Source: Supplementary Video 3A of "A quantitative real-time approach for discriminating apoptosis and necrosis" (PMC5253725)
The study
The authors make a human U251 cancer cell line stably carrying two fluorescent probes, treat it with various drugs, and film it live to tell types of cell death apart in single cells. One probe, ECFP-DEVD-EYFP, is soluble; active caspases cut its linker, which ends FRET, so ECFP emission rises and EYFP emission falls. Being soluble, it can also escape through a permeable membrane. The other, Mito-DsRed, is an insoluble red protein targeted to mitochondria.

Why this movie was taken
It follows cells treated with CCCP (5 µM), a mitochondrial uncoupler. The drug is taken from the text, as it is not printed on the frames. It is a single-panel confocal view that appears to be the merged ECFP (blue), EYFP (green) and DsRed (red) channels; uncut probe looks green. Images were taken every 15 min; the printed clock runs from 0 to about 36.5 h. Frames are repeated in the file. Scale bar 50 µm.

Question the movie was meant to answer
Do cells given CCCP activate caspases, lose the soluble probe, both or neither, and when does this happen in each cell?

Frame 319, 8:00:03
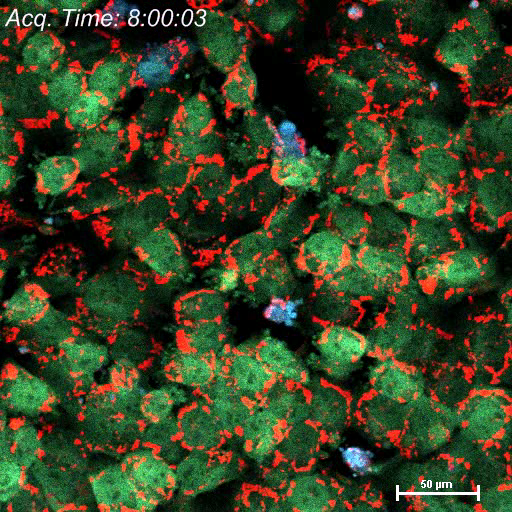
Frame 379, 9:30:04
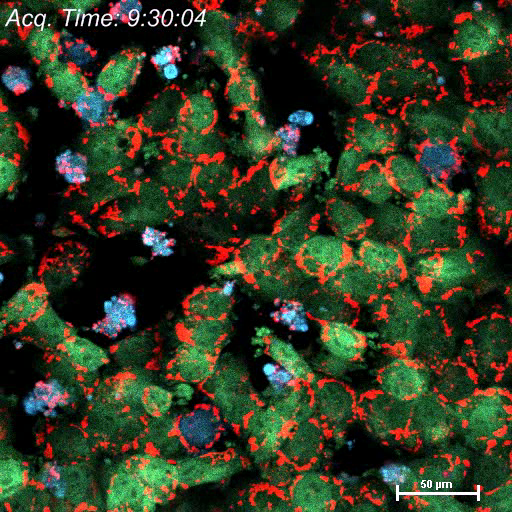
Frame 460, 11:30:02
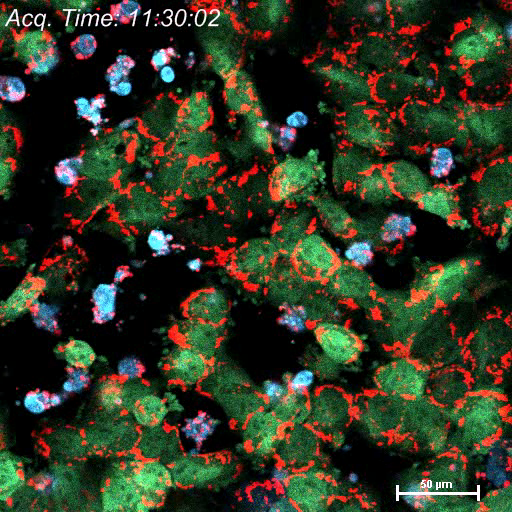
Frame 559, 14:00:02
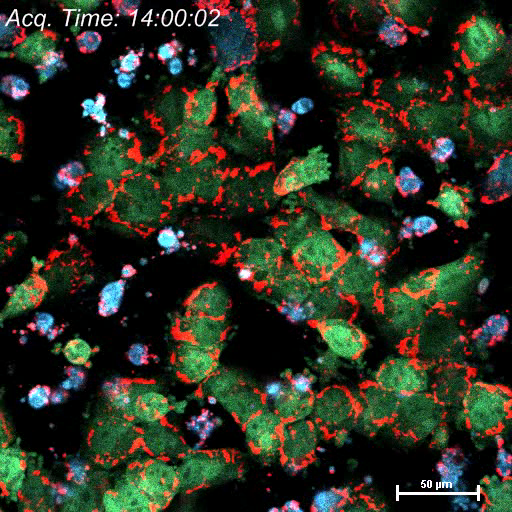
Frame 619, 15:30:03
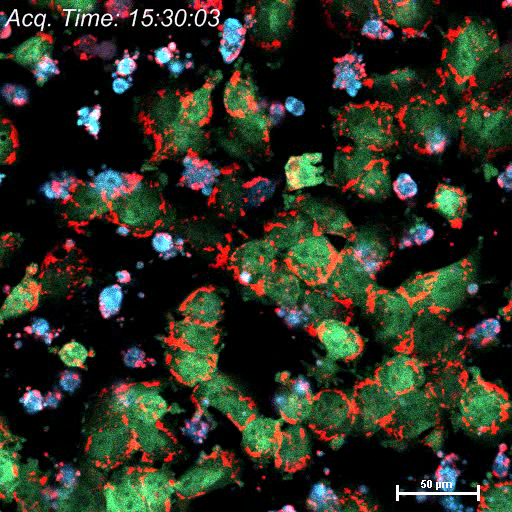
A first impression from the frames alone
A cell blebs for hours without caspase cleavage, then loses its blebs and is still uncut at 36:30. Seen: read across the sheets, the blebbing cell of 8:00-14:30, the notched cell of 15:30, the star of 17:30 and the rod of 29:00-35:00 look like one cell. If so, it carries probe-filled blebs from about 8:00, touches a dying neighbour, and later smooths its outline while EYFP stays dominant. That exceeds the seventeen hours given in the summary and suggests that this blebbing can reverse rather than being slow commitment. Known: blebbing needs actomyosin contraction and weak membrane-cortex attachment, not necessarily caspases. Inference: energy stress may destabilise the cortex, and the cell may later adapt, for example through stronger glycolysis or falling effective CCCP. A survivor of this kind could be miscounted as dying if scored by shape.

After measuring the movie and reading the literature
Blebbing CCCP-treated cell smooths out without detectable caspase activity
In a culture treated with CCCP, a drug that uncouples mitochondria, one cell carried many small surface bulges for hours, shrank, then rounded off to a smooth outline and showed no sign of the cell-death enzymes (caspases) by the end of the 36.5 h film, but it never spread out again, so it had not visibly recovered.

What cannot be tested comes first. No ATP, membrane-potential, actin, adhesion, inhibitor or washout data exist for this cell, and the film ends at 36:30. Cause, mechanism and final fate are therefore open. What follows concerns one cell.

Cells bleb when the membrane lifts from its contractile actin cortex, in apoptosis but also in migration, division and stress (established knowledge). The reader asked whether one CCCP-treated cell blebbed for hours uncut, smoothed its outline and survived.

The observation holds. The cell is compact at 7:00 and carries green knobs at 7:30, one sample before its neighbour turns cyan. Between 15:00 and 16:00 it retracts and rounds in place. Successive masks overlap by 0.72 or more after frame 601, and area falls from 1544 to about 1000 px. Small protrusions reach zero at about 27:00 by one counter and by about 30:00 by a coarser one, while edge sharpness rises, which excludes defocus.

The probe stays uncut. Its blue/green ratio creeps from 0.51 to 0.57-0.60, but uncut cells elsewhere drift from 0.49 to 0.57, and cut objects sit near 1.2-1.36. The authors' ratio movie agrees. The same measurement catches other cells cutting within 30 min.

The interpretation holds only in part. Blebbing ended without cleavage, but the cell never re-spread and finished with two lobes, one poor in mitochondria. Other cells weigh against reading smoothness as rescue. Of four named comparison cells, three cut late: two knobbed ones at 29:00 and one smooth one at 27:30; the fourth stays uncut with protrusions. Of 17 uncut objects picked at 16:00, 8 crossed the cut threshold, 3 were lost by merging and 6, including this cell, stayed uncut to the end. A valinomycin cell blebbed about 10 h before cutting. Staying uncut is itself ordinary: the paper's flow data put most CCCP cells in the non-apoptotic class at 24 h.

The paper does not discuss this behaviour, yet Figure 3a prints this very cell three times, uncut. The nearest paper opened, PMC10329692, shows full recovery from blebbing once ethanol is removed. What is left here is the uncoupler, the long same-cell caspase reading and the lack of re-spreading, in one cell.

I conclude: real and well tracked, a new case of a known kind. Scoring CCCP death by blebs alone could misjudge such a cell; how often is unknown. Decisive tests would be longer filming, many tracked cells, a caspase inhibitor and washout.

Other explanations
1. Adaptation and genuine recovery: for, uncut with probe retained at 36:30; against, no re-spreading and no energy data. Probability 0.12.
2. Slow commitment with death after the film: for, 3 of 4 comparison cells and 8 of 17 cohort objects cut after 16:00; against, no ratio rise by 36:30. Compatible with the best explanation; probability about 0.5 that it would later cut or leak, 0.12 as sole account of smoothing.
3. Many small blebs replaced by one large stable bleb: for, bilobed end with one mitochondria-poor lobe; against, clear only in the last samples and lobe size not established. Probability 0.09 as main account.
4. Different cells joined by eye, or focus: excluded by overlap and rising edge sharpness. Below 0.02.
5. Hidden cleavage: the small B/G rise equals that of uncut cells; weak sublethal activity cannot be ruled out on display-scaled video.
6. Dying neighbour as trigger: knobs appear one sample before the neighbour turns cyan; an earlier unseen change is possible.

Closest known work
Nearest paper opened (passages): PMC10329692. SH-SY5Y, PC12, HT22 and Neuro-2a cells recover from blebbing and shrinkage after ethanol is washed out; recovery does not follow cytochrome c release. Same: blebbing and shrinkage need not be terminal. Left as different: uncoupler with no reported washout, a glioma line, hours of follow-up of a still-shrunken cell, caspase probe read in the same cell; n = 1.
Search abstracts only, not opened: PMC6414319, stem cells, dynamic blebbing distinct from apoptotic blebbing in caspase 3/7 activation and stopped by laminin. PMC6733836, silver gives irreversible blebs in U251. PMC5562711, ROCK-1-driven non-apoptotic blebbing. PMC4328143 and PMC4522647, stable or leader blebs in motile or confined cells. PMC5655817, anastasis, which is survival after caspase activation, not seen here.

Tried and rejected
Different-cell and focus explanations: rejected. Sustained ECFP/EYFP rise: present but shared by uncut cells. Neighbour death as trigger: wrong order at 30-min sampling. Bleb counts before frame 421 and at 481-520 rejected for merged masks. First automated track of cell A locked onto a cut object and was discarded; the repeat follows it and finds the cut at 29:00. A first cohort script returned nothing and was replaced by a faster one with a coarser protrusion counter; the two counters disagree at single frames. That counter misses dim knobs. Loss of saturated red at frames 640-700 recovered later, so not mitochondrial loss. A lobe-splitting measure was not obtained. Searches on uncoupler blebbing and reversible blebs in ATP depletion gave no direct match; the index covers titles and abstracts only.

